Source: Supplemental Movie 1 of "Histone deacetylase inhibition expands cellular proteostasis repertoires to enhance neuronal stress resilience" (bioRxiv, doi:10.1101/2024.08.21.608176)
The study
The authors use the C. elegans sensory neuron PVD, which has an elaborate dendritic arbor, along with mouse and human neurons, to test how histone deacetylase complexes affect the way neurons cope with membrane trafficking stress and ER protein folding stress.

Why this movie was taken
It is part of the wild-type description of trafficking in PVD. Live L4 hermaphrodite, anaesthetised with levamisole; no stress mutation. DMA-1::GFP (endogenous tag) reports a transmembrane receptor that promotes dendrite branching; mScarlet::RAB-10 (endogenous tag) reports RAB-10, a marker of recycling endosomes. Three panels side by side: composite (DMA-1 green, RAB-10 red), DMA-1::GFP alone in grey, mScarlet::RAB-10 alone in grey. According to the methods, such movies show the cell soma and proximal primary dendrite in a single focal plane, anterior left and dorsal up. Two-colour images every 600 ms; 200 frames in the file, no clock printed. Scale bar 5 µm.

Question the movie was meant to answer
How are DMA-1 and RAB-10 distributed relative to each other in the soma and primary dendrite, and how does each signal behave over time?

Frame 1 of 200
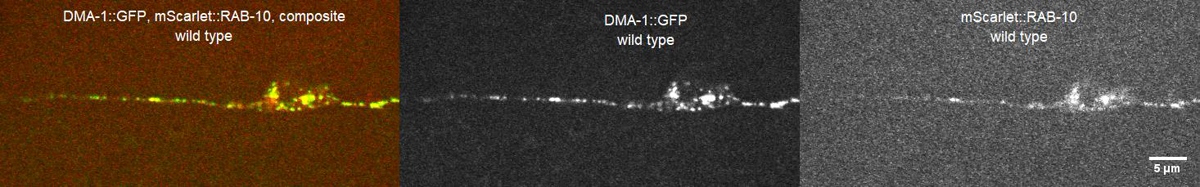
PVD is a sensory neuron whose soma sends a primary dendrite both ways along the body wall, and higher-order branches grow from it. DMA-1 is the receptor that drives this branching. It is made in the ER, passes through the Golgi and must be carried out to the dendrite membrane, where in other work it binds a ligand complex (SAX-7, MNR-1, LECT-2) from surrounding tissue. RAB-10, a small GTPase that cycles between cytosol and membrane, marks recycling endosomes, and earlier genetic studies found that it is needed to deliver DMA-1 to dendrites. The movie asks whether the receptor rides in RAB-10 compartments, and how mobile they are in an unstressed neuron.

At the start, most visible DMA-1 sits in discrete puncta rather than a smooth surface outline, so much of it is probably in vesicles or endosomes. In the soma, large clusters and smaller puncta border a signal-poor centre, probably the nucleus. Beads line the primary dendrite on both sides. RAB-10 overlaps many of these structures, but not all: a patch at the soma's anterior base is RAB-10-rich and DMA-1-poor, while some puncta carry mainly DMA-1. RAB-10 also shows a hazier somatic signal, perhaps its cytosolic pool. Which carriers are moving cannot yet be told.

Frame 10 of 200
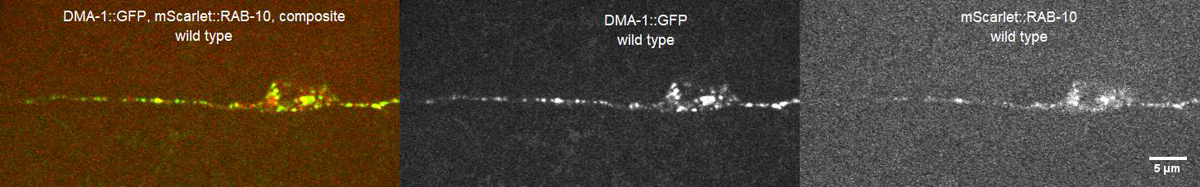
Over these 5.4 s the neuron keeps most of its visible DMA-1 in compartments that hold their place, while smaller carriers shift around them. The large cluster posterior to the presumed nucleus stays put and the anterior one changes only in outline, as expected of big organelles or groups of packed endosomes, perhaps Golgi-associated. The brightest bead in the anterior dendrite also remains, but RAB-10 creeps about 0.8 µm toward the soma within it, until the two peaks coincide. This shared compartment is therefore tethered only loosely, or is a group whose RAB-10-rich member is moving.

The small DMA-1 puncta along the ventral edge of the soma and at the neck of the anterior dendrite rearrange within a second or two. This probably reflects short microtubule-based runs mixed with diffusion, though some puncta may simply leave the single focal plane. None can be followed far enough to assign a direction or to show net export. RAB-10 keeps its broad overlap with DMA-1, but its fainter, noisier signal does not yet show whether the small carriers bear it.

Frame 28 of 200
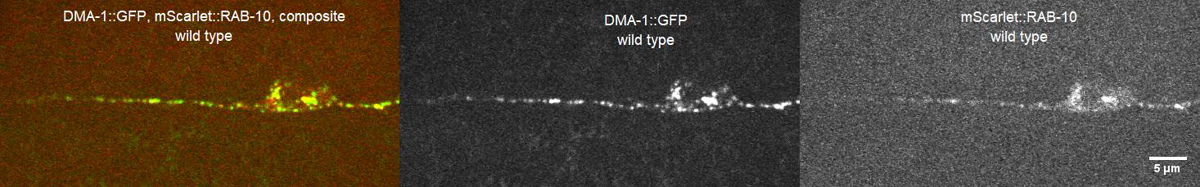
PVD moves a shared DMA-1/RAB-10 body back and forth in the anterior dendrite around stations that otherwise hold their place. About 1 s into this 10.8 s interval the brightest compartment divides, and one part lies roughly 1.4 µm closer to the soma in both channels. The parts stay side by side for several seconds, draw together, and then run outward about 1.5 µm within the last 3 s. DMA-1 and RAB-10 make the outward run together, so the receptor very probably rides in a mobile RAB-10 compartment. In other work the microtubules here are mostly minus-end-out [PMC4669152], so dynein could drive the outward run and a kinesin the inward one. In the last second or so a fainter DMA-1 carrier farther out also runs about 3 µm away from the soma, without detectable RAB-10.

In the soma, the posterior cluster keeps its place but its edge changes, with a DMA-1-biased lobe flanking the part rich in both markers, which suggests closely packed compartments of different composition. The RAB-10-rich, DMA-1-poor patch at the anterior base persists throughout, so it is a real domain, perhaps endosomes handling other cargo. Puncta along the ventral edge keep rearranging, but none can be followed into the dendrite.

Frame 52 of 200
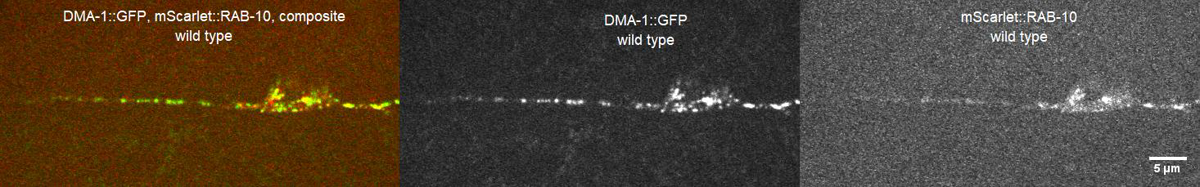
PVD draws RAB-10 compartments outward into a station in the posterior dendrite, just beyond the soma. Separate RAB-10 puncta become a thin, nearly continuous row by about 7 s into this 14.4 s interval. Over the next 7 s the row becomes one brighter, elongated body whose peak moves about 1 µm away from the soma, where it meets a DMA-1 bead that was already there. DMA-1 also creeps along this stretch and the bead brightens, so both markers converge. Carriers may have stalled together or fused, or a tubule may have shortened; the resolution cannot separate these, and short outward movement is not yet net export.

In the anterior dendrite, the shared body creeps about 2 µm toward the soma. DMA-1 and RAB-10 move together and leave a DMA-1 bead with little RAB-10 at the former site. The once-dominant compartment has thus divided and partly relocated, and the row of similar puncta that results is not simple dispersal. In the last second, small carriers from both sides close in on the anterior neck. The posterior somatic cluster stays in place, but its DMA-1 looks more fragmented, through rearrangement or a slight focus shift.

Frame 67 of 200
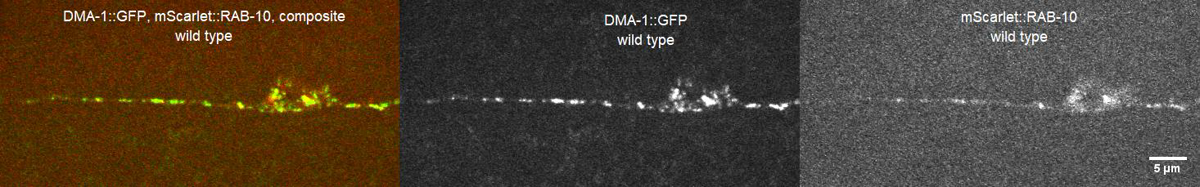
PVD assembles a shared station at the anterior neck in the first second of this 9 s interval. Small DMA-1 carriers from the soma side and the dendrite side close in, and a compact bead rich in both markers forms and then holds still. Farther out, the shared body that had crept toward the soma returns. At about 4 s it runs roughly 1.8 µm outward within about a second, in both channels, and rejoins the bead it had left. In the posterior dendrite, a faint DMA-1 carrier leaves the shared body near 6 s and runs more than 2 µm outward to the next large group within about 3 s, which is local outward transport, while the RAB-10-rich body itself stays bright. The posterior somatic cluster keeps both markers, and the RAB-10-rich patch at the anterior base persists beside DMA-1-rich neighbours.

The large change comes in the last 1.2 s. DMA-1 beads sharpen along much of the anterior dendrite after having faded, dorsal somatic puncta appear, and the ventral edge and posterior dendrite dim. So coordinated a change probably means the worm shifted through the focal plane, not that receptor was delivered or lost.

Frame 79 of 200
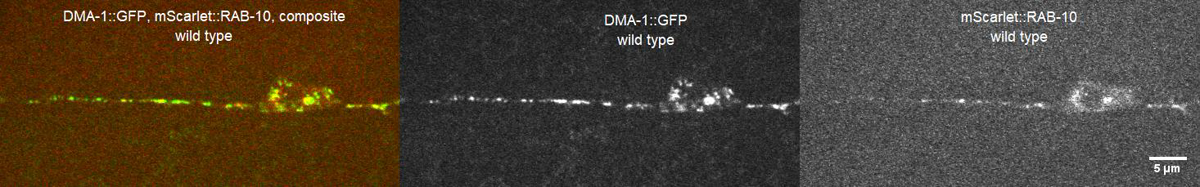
PVD sends a shared carrier out of its anterior neck station at the end of this 7.2 s interval. The compact bead carrying both markers holds still until the last 1.2 s. Then it divides: one part stays, and a smaller spot, visible in DMA-1 and RAB-10, leaves it and is more than 1 µm farther from the soma by the last frame. This favours a departing carrier over in-place spreading, though one run does not show net export.

The main somatic compartments keep their places while their shapes change. The large posterior cluster, rich in both markers, draws in from an elongated, lobed outline to a compact, rounder one, while a small DMA-1 body beside it stays distinct for most of the interval. Packed endosomes or Golgi-associated membranes may be regrouping, but rotation would look similar. The dorsal puncta revealed by the earlier shift remain visible, so the new focal plane has largely held. RAB-10 now outlines the signal-poor centre more clearly, which fits cytosolic and vesicular RAB-10 surrounding a nucleus. In the posterior dendrite, both markers persist in elongated bodies and take on a forked outline farther out, possibly at a branch point.

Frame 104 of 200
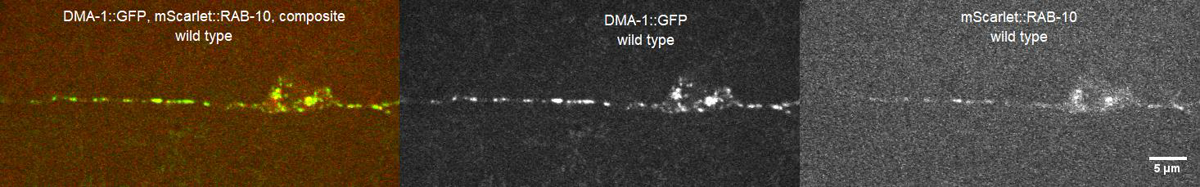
PVD runs DMA-1 carriers both ways through the anterior dendrite during these 15 s, while its two large somatic groups hold their places. The shared carrier that left the neck station continues outward, covers about 3.5 µm in the first 2.4 s (roughly 1.5 µm/s) and joins a DMA-1 bead farther out. From about 6 s a DMA-1 carrier comes the other way. It leaves the long beaded row, pauses for about 2 s at that same bead with RAB-10 clearly present, and reaches the neck near 13 s, about 7 µm in all. Beads along this dendrite thus act as stopping places, and the sparse stretch is crossed in both directions. With mostly minus-end-out microtubules here [PMC4669152], outward runs fit dynein and inward runs a kinesin.

On the other side, a DMA-1 body leaves the posterior lobe of the soma at about 6 s, moves some 2.5 µm into the root of the posterior dendrite within 4 s and stays there. This is one clear exit from the cell body, although RAB-10 on it cannot be told from the somatic haze. In the soma, RAB-10 stays concentrated in an anterior arc and a posterior focus that coincides with the large DMA-1 body, so this looks like a lasting shared compartment or a tight group.

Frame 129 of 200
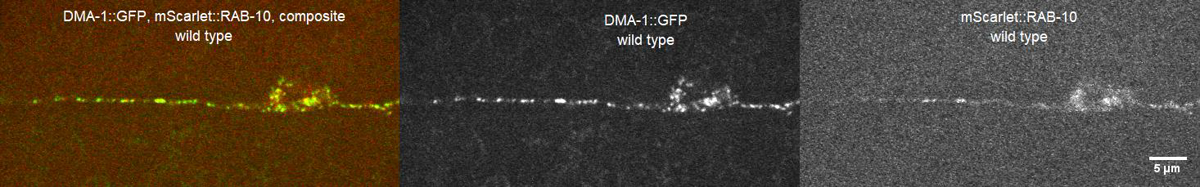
PVD keeps passing carriers between stations in the anterior dendrite for another 15 s. In the first 3 s a carrier with both markers runs about 3 µm toward the soma between two distal beads. Near the bright bead, a shared body moves about 1 µm toward the soma and back again between about 4 and 12 s. From about 9 s a small DMA-1 carrier with faint RAB-10 crosses the sparse stretch nearest the soma, some 4 to 5 µm inward in under 4 s. At about 12 s another DMA-1 carrier leaves the bright bead outward and covers a similar distance. Opposite runs this close together fit carriers that can engage either motor direction, and they show no net flow.

In the soma, the anterior arc and posterior focus of RAB-10 still flank the signal-poor centre. The large posterior DMA-1 body becomes dimmer and more lobed, while the RAB-10 focus at the same site dims slightly but stays in place. This suggests a group of packed endosomes rather than one rigid organelle, though a slight tilt or focus change could also alter the outline, and bleaching may contribute to the dimming.

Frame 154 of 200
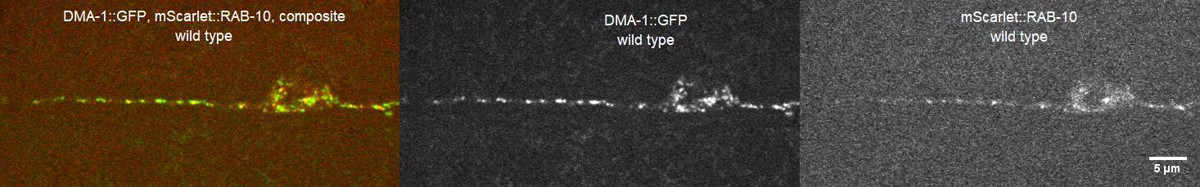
PVD moves a shared DMA-1/RAB-10 carrier toward the soma along the anterior dendrite. About 2 s into these 15 s it separates from the bright station roughly 14 µm from the cell body, which itself stays behind with both markers. The carrier then travels about 4.3 µm inward in 6 s, near 0.7 µm/s, visible in both channels in every frame, and stalls for the rest of the interval. It passes the intervening DMA-1 beads without carrying them along, so this is movement of one body and not exchange of brightness between neighbours or a shift of the worm. A smaller shared body farther out creeps about 1.4 µm the same way. This is the clearest evidence so far that the receptor travels in a RAB-10 compartment. In other work, anterior PVD dendrite microtubules are mostly minus-end-out [PMC4669152], so a kinesin could drive such inward movement, perhaps returning or redistributing receptor.

In the soma, the posterior RAB-10 focus is loosest in the first several seconds and compact again at the end, so the loosening was reversible. DMA-1 there alternates between compact and beaded forms, consistent with regrouping endosomes or small focus shifts. The anterior RAB-10 domain remains but looks more diffuse.

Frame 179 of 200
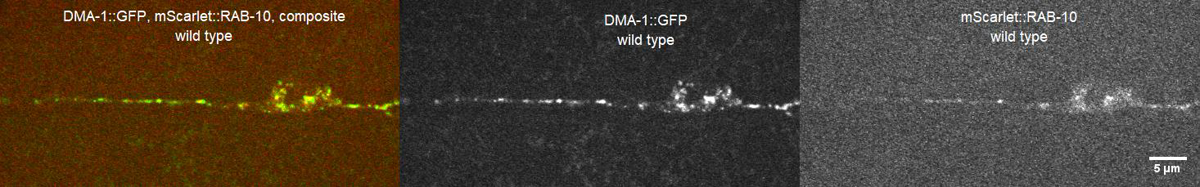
PVD moves a shared DMA-1/RAB-10 body back and forth in the anterior dendrite. The body at the soma-side end of the bead row holds for about a second, runs about 2.5 µm toward the soma in the next 3 s, then stays near its new site for some 9 s, creeping slightly inward. In the last 2 s it reverses and lies more than 1 µm farther out by the end, still moving. RAB-10 follows DMA-1 through every step, including the reversal, so both markers ride together. Opposing motors taking turns, or a tether that lets go and recaptures the carrier, could produce this. The reversal means that the inward run before it did not set a lasting direction.

The next shared station toward the soma barely moves, so this is not a shift of the whole worm. From about 8 s a faint DMA-1 carrier crosses the gap between the two, roughly 3.5 µm inward in some 5 s with a pause midway. In the soma, the posterior shared compartment becomes compact and RAB-10-bright near mid-interval, then spreads and dims again, consistent with reversible regrouping or slight focus drift.

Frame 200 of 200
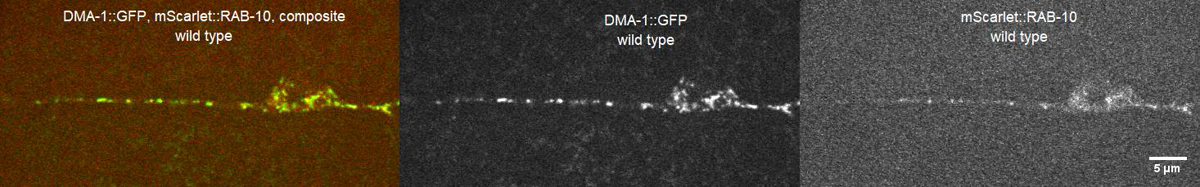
PVD reverses the shared DMA-1/RAB-10 body in the anterior dendrite once more. The body first continues outward by about 0.9 µm until 2 to 3 s, pauses there until about 5 s, then runs roughly 1.3 µm inward over the next 3 to 4 s and stalls. RAB-10 makes the same turns while the next station toward the soma stays put, strengthening the case that both markers ride together. This looks like short back-and-forth runs between pauses, probably from competing motors or tethering, rather than steady transport.

Farther out, about 22 µm from the soma, DMA-1 carriers arrive from both sides at one bead. From about 2 s, puncta come outward from the next bead toward the soma, and near 7 s another joins from the distal side. By about 9 s the station's DMA-1 has more than doubled and RAB-10 rises faintly, while neighbouring beads do not brighten alike, so carriers accumulate at a local stopping place.

In the soma, the posterior shared compartment stretches, becomes compact with a brighter RAB-10 focus by about 8 s, then extends a DMA-1-rich arm. The posterior dendrite keeps both markers in its forked outline.

Over two minutes, DMA-1 overlaps RAB-10 extensively but incompletely in long-lived clusters and locally mobile carriers. Net export remains undemonstrated.

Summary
PVD keeps much of its visible DMA-1 in compartments along the soma and primary dendrite, where the receptor can be stored, sorted or moved. RAB-10, which earlier genetic work linked to DMA-1 delivery, marks many but not all of them.

Over two minutes, large somatic groups stayed on either side of the probable nucleus while smaller carriers rearranged within seconds. The posterior group was compact near 47 s, dimmer and more lobed by about 75 s and compact in RAB-10 again by about 90 s, suggesting packed endosomes that regroup reversibly, although focus or tilt could contribute. A focus shift near 39 s complicates comparisons across it.

In the anterior dendrite, shared carriers ran both ways between stations, typically 1 to 5 µm at about 0.5 to 1.6 µm/s. Joint outward runs came near 15, 35, 47 and 107 s; joint inward runs came near 63, 82, 95 and 113 s. In the posterior dendrite, a RAB-10 row formed near 23 s and drew outward by about 1 µm into one body by 31 s, with DMA-1 brightening alongside, and a DMA-1 body entered the dendrite root from the soma near 55 s. Net export was not shown.

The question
The movie answers the question largely for this one cell. DMA-1 and RAB-10 overlap extensively but incompletely in both soma and dendrite (frames 1, 52, 79 and 200). Some puncta and some moving carriers show DMA-1 with no detectable RAB-10, and a patch at the soma's anterior base is rich in RAB-10 but poor in DMA-1 (clearest in frames 1–67, fading afterwards). DMA-1 is mostly punctate, while RAB-10 adds a hazy, probably partly cytosolic, somatic signal. Earlier work with a DMA-1 transgene found only a small portion of its puncta overlapping RAB-10 [PMC4669152], so expression level or focal plane may matter.

Both markers combine lasting stations with local movement. Matched tracks through runs, pauses and reversals (frames 22–60, 77–83 and 130–200) strongly support co-transport, and RAB-10 vesicles were earlier seen moving both ways in PVD dendrites [PMC4578882]. Overlap at this resolution does not prove a shared membrane, however. Weak RAB-10 signal and the single focal plane leave the shared fraction and net direction unmeasured.

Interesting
1. Shared carriers run, pause and reverse in the anterior dendrite (throughout; clearest in frames 130–200). Microtubules are mostly minus-end-out there and plus-end-out in the posterior dendrite [PMC4669152], so dynein could drive outward anterior runs and a kinesin the inward ones. Switching could let one carrier serve several sites before delivery. Confidence is high for back-and-forth motion and low for mechanism. Photoconversion of one body, and acute dynein or kinesin depletion, would test it.

2. The RAB-10-rich, DMA-1-poor somatic patch suggests endosomes handling other cargo, Golgi-associated RAB-10, or a compartment where GFP is quenched. Its early persistence is fairly certain, its identity unknown. Golgi, RAB-11 and lysosome markers, plus a pH-resistant tag on DMA-1, would distinguish these.

3. Carriers gather at stations. RAB-10 puncta become a row and then one body in the posterior dendrite (frames 28–52), a shared bead assembles at the anterior neck (frames 50–53) and later sends out a carrier (frames 77–83), and DMA-1 accumulates at a distal bead (frames 182–200). These may be sites where receptor is sorted or held. Confidence is good for the gathering, low for fusion. Super-resolution volumes could resolve the membranes, and photoconverting one punctum would show whether its contents mix.

